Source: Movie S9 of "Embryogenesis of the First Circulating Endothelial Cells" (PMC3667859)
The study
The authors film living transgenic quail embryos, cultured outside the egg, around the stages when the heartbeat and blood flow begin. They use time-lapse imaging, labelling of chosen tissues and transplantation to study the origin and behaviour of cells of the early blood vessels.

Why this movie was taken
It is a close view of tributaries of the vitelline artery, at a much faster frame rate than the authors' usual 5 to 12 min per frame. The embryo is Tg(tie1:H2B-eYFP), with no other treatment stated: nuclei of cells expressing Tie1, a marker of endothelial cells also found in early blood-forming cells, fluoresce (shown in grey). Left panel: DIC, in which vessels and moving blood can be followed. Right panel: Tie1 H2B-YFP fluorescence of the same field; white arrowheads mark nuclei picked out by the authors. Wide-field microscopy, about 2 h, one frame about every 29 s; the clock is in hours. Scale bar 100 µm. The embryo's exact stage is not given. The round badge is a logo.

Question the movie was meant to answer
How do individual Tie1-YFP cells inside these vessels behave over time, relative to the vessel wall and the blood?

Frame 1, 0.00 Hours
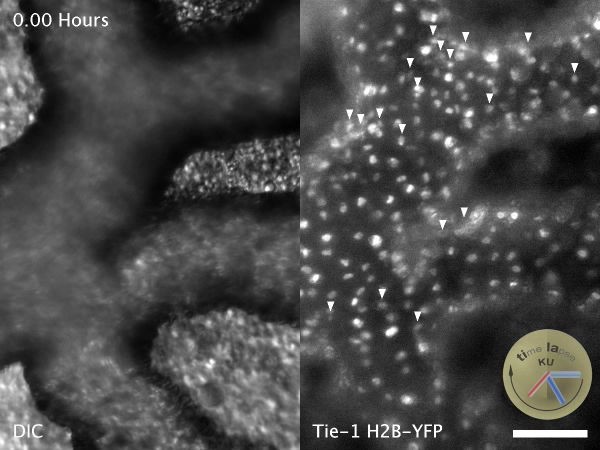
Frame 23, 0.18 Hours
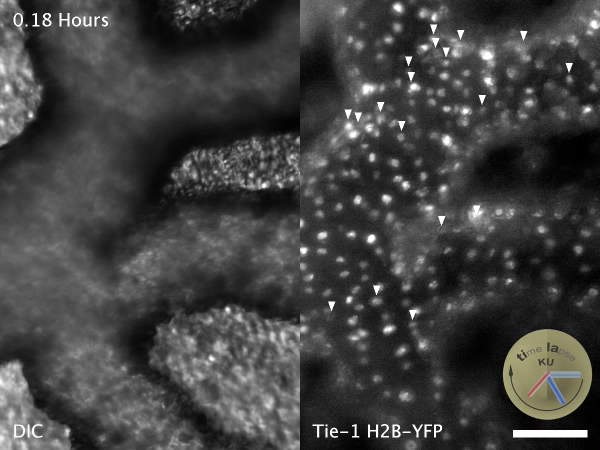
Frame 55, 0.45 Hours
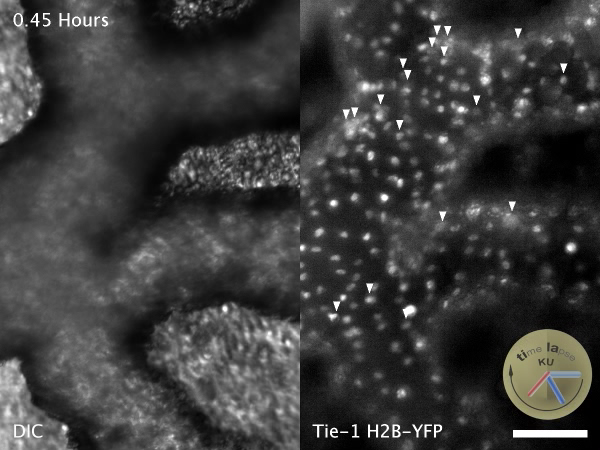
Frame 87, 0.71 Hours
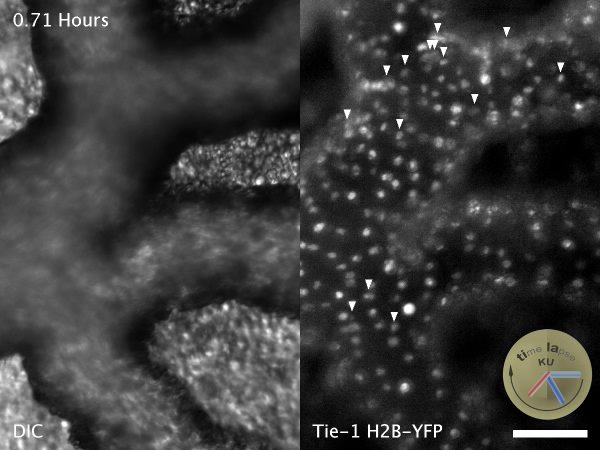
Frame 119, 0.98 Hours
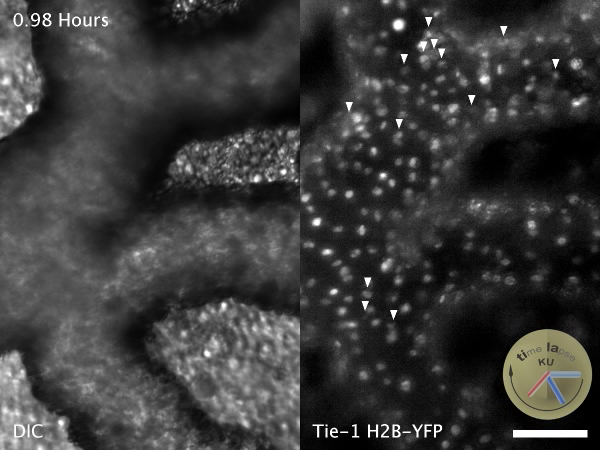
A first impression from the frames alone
Wall-associated Tie1-positive cells slip, rest, then run and vanish, as if released into the blood. Seen: most nuclei keep their neighbours, but 10 of the 18 marked cells jump about 35–75 µm between consecutive frames at least once, and most are lost straight after. Clear cases are at about 0.52, 0.55, 0.78, 1.47, 1.62–1.63, 1.70 and 1.76 h. Neighbours stay still and the runs lead from the trunk into branches. Established: Tie1 marks endothelial cells and some early blood-forming cells, and crawling alone is far slower than these jumps. Inference: a subset of wall cells detaches stepwise under flow in an ordinary yolk-sac artery tributary. They could be true endothelial cells, hemogenic cells, or blood cells adhering temporarily to the wall.

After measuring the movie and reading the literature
Vessel-lining cells jump, then join the bloodstream
In a quail embryo's yolk-sac artery branches, a few Tie1-marked cells that rest on or creep along the vessel suddenly jump tens of micrometres and then vanish, which matches what the authors already describe for this movie as cells rolling and being swept into the blood.

Untested here: that blood flow causes the jumps, that the cells touch the wall, and that they came out of the endothelial sheet. Those need stopped flow, optical sections and cell-type labels, which this movie lacks.

The movie shows branches of the vitelline artery. Most Tie1-YFP nuclei keep their neighbours; the authors' arrowheads mark a minority. Because the arrowheads are hand-made tracks, I tested the nuclei beneath them. In 5 of 13 jump candidates, a nucleus dims at its site and a spot appears at the marked place, 37-67 µm away, in the next frame. None of 6000 random pairings met the same criterion. The clearest, at 1.62 h, loses 60 grey levels at the origin and gains 69 at the destination, which is dark again one frame later. In four of the five the new spot lasts one frame; in the other, two. The 0.78 h event is weak and the 0.52 h event sits at the threshold, with two arrowheads overlapping. Eight candidates do not pass: some show a gain without a loss, one no loss at all, and three cannot be scored at the destination because arrowheads cover it. The first reader's count of 10 of 18 was therefore not reproduced, and runs go into several arms rather than only from trunk to branch.

Neighbouring tissue moves 3 µm at most between frames and no frames repeat, so drift and splicing do not explain the jumps. At 1.2-2.2 µm/s or more, crawling cannot either. Between jumps marked cells creep slowly or hardly move.

The best reading is that loosely held cells inside the vessel are carried off by flow in steps. Identity remains open: Fig 2 and the text show weakly Tie1-positive blood cells that contain haemoglobin and lack the endothelial marker QH1, so temporarily lodged blood-lineage cells are a strong rival. Hemogenic cells are a weaker one.

By eye, related behaviour appears in two other movies: a cluster hopping through S1 and a slow luminal cell beside fast streaks in S10. S2 and S8 could not test single jumps.

This is the source paper's own result. The S9 legend describes slow rolling, vibration in place and abrupt departure, and says all arrowheaded cells entered circulation. The Results describe 20-50 µm jumps followed by disappearance, and Fig 6 shows such losses for QH1-positive cells. A mouse study later filmed yolk-sac progenitors vanishing from the wall within one frame. Only the step sizes of five events go beyond the paper's text.

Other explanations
(1) Blood-lineage Tie1-low cells lodged temporarily on the wall: about 45% for many marked cells. For: Fig 2 and text show weak Tie1-YFP cells that are benzidine-positive and QH1-negative, and the Discussion describes temporary trapping at bottlenecks. Against: long rests of up to about 2 h among sheet nuclei. Not separable in this movie.
(2) Hemogenic endothelium budding into flow: about 15%. For: filmed in mouse yolk sac. Against: CD41+ cells are only about 0.5-1.3% of Tie1-YFP blood cells; no marker here.
(3) Different passing cells joined by the annotators: about 10% for the passing events, higher for the 8 others. Against: simultaneous loss and gain, 0 of 6000 in the null.
(4) Drift, focus or splicing: under 3%; neighbours still, no repeats.
(5) Self-driven crawling: under 3%; at least 1.2 µm/s.
Rivals 1-2 concern cell identity and can hold together with the flow explanation.

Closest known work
PMC3667859 (source, opened): nearest; same movie, same behaviour and same conclusion. Left as new: only the measured step sizes and null test for 5 events.
PMC5341067 (opened, passages): mouse yolk-sac EMPs round up from labelled endothelium and disappear within a single frame; EMP-derived cells move slowly along vessels. Differs in species, marker, and in showing hemogenic identity.
PMC3195083 (opened, passages): quail-chick chimeras trace circulating endothelial cells to extra-embryonic tissue; same cell class, no filmed jumps in the passages read.
PMC2939056 (not opened, search abstract): dynamic imaging of vessel formation in transgenic quail.

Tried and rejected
Automatic arrowhead linking swapped tracks and took bright nuclei for arrowheads, so it cannot support or refute '10 of 18'. Automatic search for unmarked losses: 1 event with strict masking, 36 losses and 33 gains with looser masking, many at the panel border or arrowheads, and it missed the clear f196-197 event; not used. A check returned nothing. The first destination for f63-64 in a check was misplaced; corrected in a check. The a check null was unmatched to single-frame gains; replaced by the paired null of a check.

